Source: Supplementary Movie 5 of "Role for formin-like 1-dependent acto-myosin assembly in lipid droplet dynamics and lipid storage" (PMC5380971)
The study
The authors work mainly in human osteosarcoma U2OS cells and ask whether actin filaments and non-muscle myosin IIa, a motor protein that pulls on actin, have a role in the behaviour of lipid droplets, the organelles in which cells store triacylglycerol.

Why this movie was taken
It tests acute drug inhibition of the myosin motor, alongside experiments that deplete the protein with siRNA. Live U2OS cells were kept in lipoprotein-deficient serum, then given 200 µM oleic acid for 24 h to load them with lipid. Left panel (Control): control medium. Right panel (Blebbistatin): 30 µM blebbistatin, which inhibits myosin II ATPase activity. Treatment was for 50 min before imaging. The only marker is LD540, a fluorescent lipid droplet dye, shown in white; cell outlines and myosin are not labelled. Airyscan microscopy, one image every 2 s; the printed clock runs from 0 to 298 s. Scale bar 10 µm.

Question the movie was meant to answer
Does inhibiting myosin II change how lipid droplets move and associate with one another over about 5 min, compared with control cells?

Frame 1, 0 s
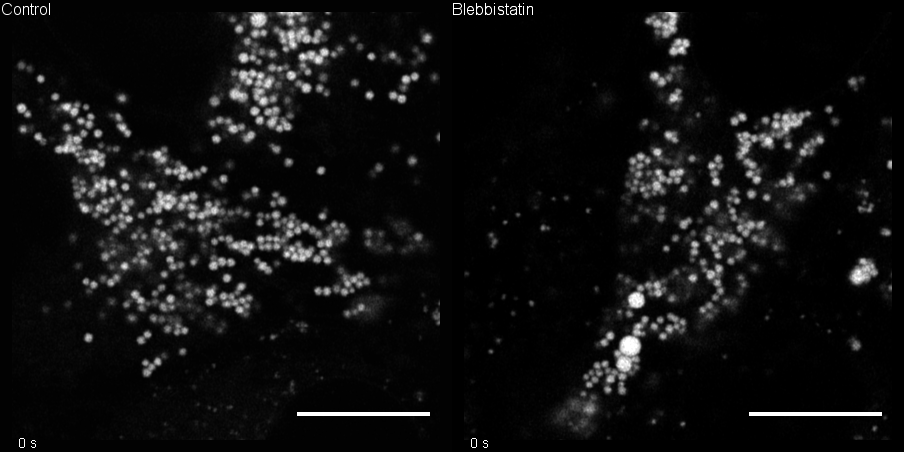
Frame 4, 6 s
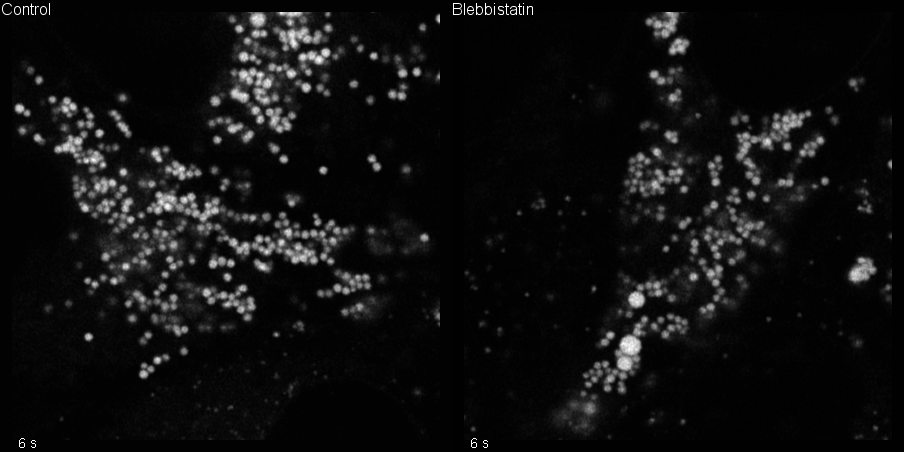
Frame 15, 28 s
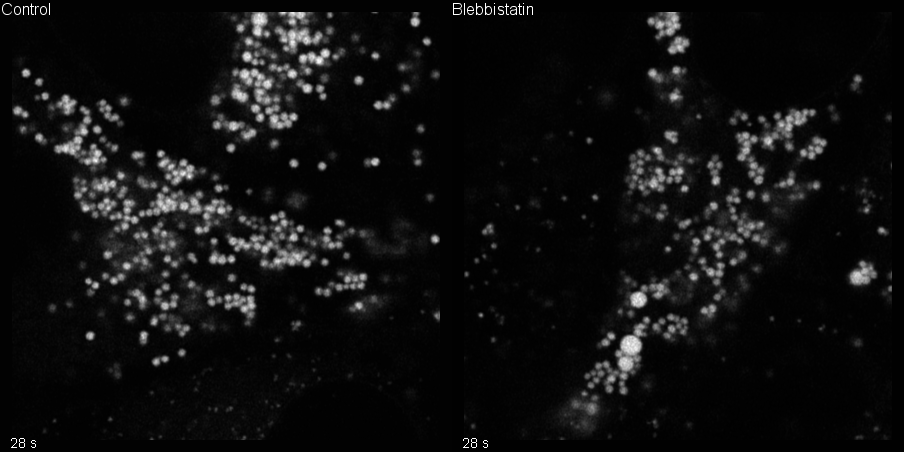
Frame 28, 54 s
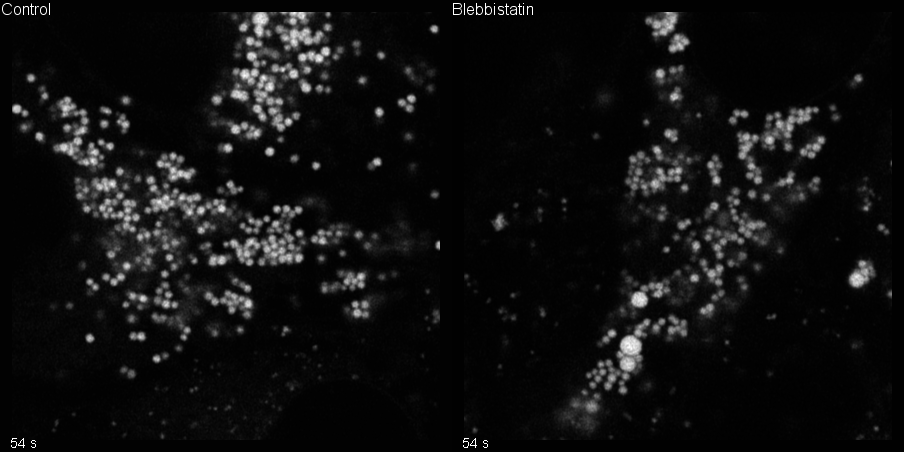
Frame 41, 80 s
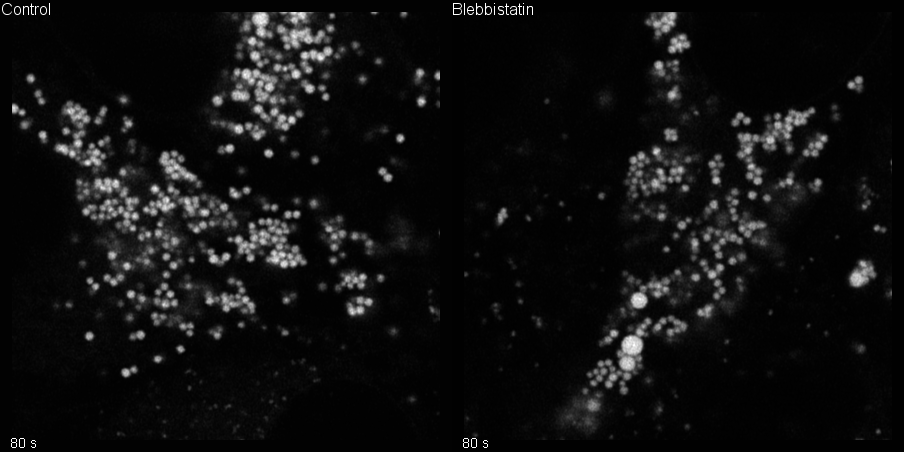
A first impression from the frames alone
The group repeatedly splits and closes along nearly the same line. Seen: two roughly parallel rows with a gap are present at 0-8 s. They pack together by about 54 s and the group rounds up by 156 s. A lower row then separates again around 196 s and 216-244 s, with a similar orientation and place, and rejoins by 254-270 s. Inference: random jostling of sticky spheres should open gaps in varying directions. Reopening along one line suggests that an unlabelled structure (microtubule bundle, actin cable, ER sheet edge or mitochondrion) persists inside the group and acts as a cleavage plane. Myosin II could act there by sliding the filament instead of pulling on the droplets themselves.

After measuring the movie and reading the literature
Droplet clump splits; no fixed line shown
In one untreated cell a cluster of fat droplets opened and closed gaps over five minutes, always in a broadly similar direction, but later gaps did not reopen where the first had been, so a fixed hidden fault line is not shown, although one that shifts by about a droplet's width cannot be ruled out.

What could not be tested comes first: LD540 is the only label, so neither a hidden filament nor myosin sliding can be seen here, and single droplets could not be followed through the packed group (0 of 10 traced back to frame 66).

Lipid droplets in an oleate-loaded cell behave like sticky beads that clump, part and clump again. The first reader saw one clump part along its lower edge at the start, close, and part again after about 196 s along nearly the same line, and proposed an internal fault line.

The gaps are real: several droplets long, with sharp droplets on both sides, and not due to duplicated frames or drift. Their direction is partly shared. The best gap is within 26° of horizontal in 4 of 5 epochs, but near 50° while the group is packed. Their place is not shared between early and late. Gap-map correlation is -0.004 to 0.026 in 3 of 3 comparisons, against 0.66 for simulated gaps on one line and 0.01 for random packings. This excludes the identical place. It does not exclude a looser line, since jittered lines gave 0.29 ± 0.25, and an early gap matches the late ones if moved about 1.8 µm along and 0.6 µm across, the best of 99 shifts. Late episodes resemble each other (0.27, 0.18) and peak at y 247-248 in 3 of 3, at different x and angles. The reported rejoining is contact at one end; a near-horizontal gap is found in 29 of 29 frames from 122.

The group's long-term recurrence is ordinary: above 3 and below 3 of 6 other Control regions. In Movie 6, 3 of 4 regions lost gap position by 240 s; one kept an aligned row. In Movie 13 an FMNL1/LifeAct focus lies between droplets at both 101 and 204 s, so a lasting structure in a gap is conceivable.

The best reading, an inference, is that sub-clumps touch and part inside an elongated lobe; similar direction in a few episodes of one group is weak evidence for a plane. The source paper already reports rapid association and dissociation in control cells and repeated separation and rejoining beside a formin focus, and suggests formin may define dissociation sites. What remains new is a weak shared direction in one group. Several figures were not opened as images, including Figs 1, 4 and 5.

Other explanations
1. Persistent or slowly moving cleavage plane (microtubule, actin cable, ER, mitochondrion), about 0.10. For: shared direction in 4 of 5 epochs; late y position; offset of the early gap only about one droplet across. In Movie 13 an arrowed FMNL1/LifeAct focus is seen between droplets at both 101 s and 204 s and is weaker at 282 s (3 sampled frames), so a lasting structure in a gap is possible. Against: same-place recurrence at the random level, 0 of 3. Decisive test, a label for filaments or organelles in this group, cannot be run: LD540 is the only marker.
2. Alignment to the long axis of the lobe, by many filaments or by shape, no single plane, about 0.13. For: near-horizontal bias in other Control regions. Against: angles differ between regions. Untested: lobe outline is not labelled.
3. Focus or projection as the sole cause, about 0.03. For: hazy droplets come and go. Against: droplets at the gap edges stay sharp.
4. Myosin sliding a hidden filament: untested. No myosin label, and only 1 of 4 Blebbistatin regions gave usable signal, so control and drug cannot be compared.

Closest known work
PMC5380971 (source, passages opened): nearest. Same: repeated dissociation and reassociation, with focal FMNL1/actin/myosin that may define the site. Differs: droplet pairs and small clusters, no gap direction. What is left as new: only the weak shared gap direction in one large group, n = 1.
PMC3692517 (opened, abstract and introduction passages): droplet clusters disperse and reaggregate with microtubule- and microfilament-dependent steps; moesin knockdown breaks tight clusters into smaller ones. No gap geometry in the passages read.
PMC4446796 and PMC7184029 (not opened, abstracts): droplet dispersion and microtubules; no splitting along a line in the abstracts.

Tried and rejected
Single-droplet tracking: of 10 lower-row droplets at frame 116, 2 traced to frame 90, 1 to frame 79, 0 at or before frame 66; not used. Closing-based gap segmentation: 365 elongated gaps, weak horizontal bias, not independent; replaced by the oriented detector. First detector run returned nothing, repeated. Drift rejected as cause. Blebbistatin comparison dropped: 3 of 4 regions had low or no signal. Corrected from the first draft: other regions do not all recur more than this group (3 of 6 Control regions do), and the shared direction and late y position had been underweighted.

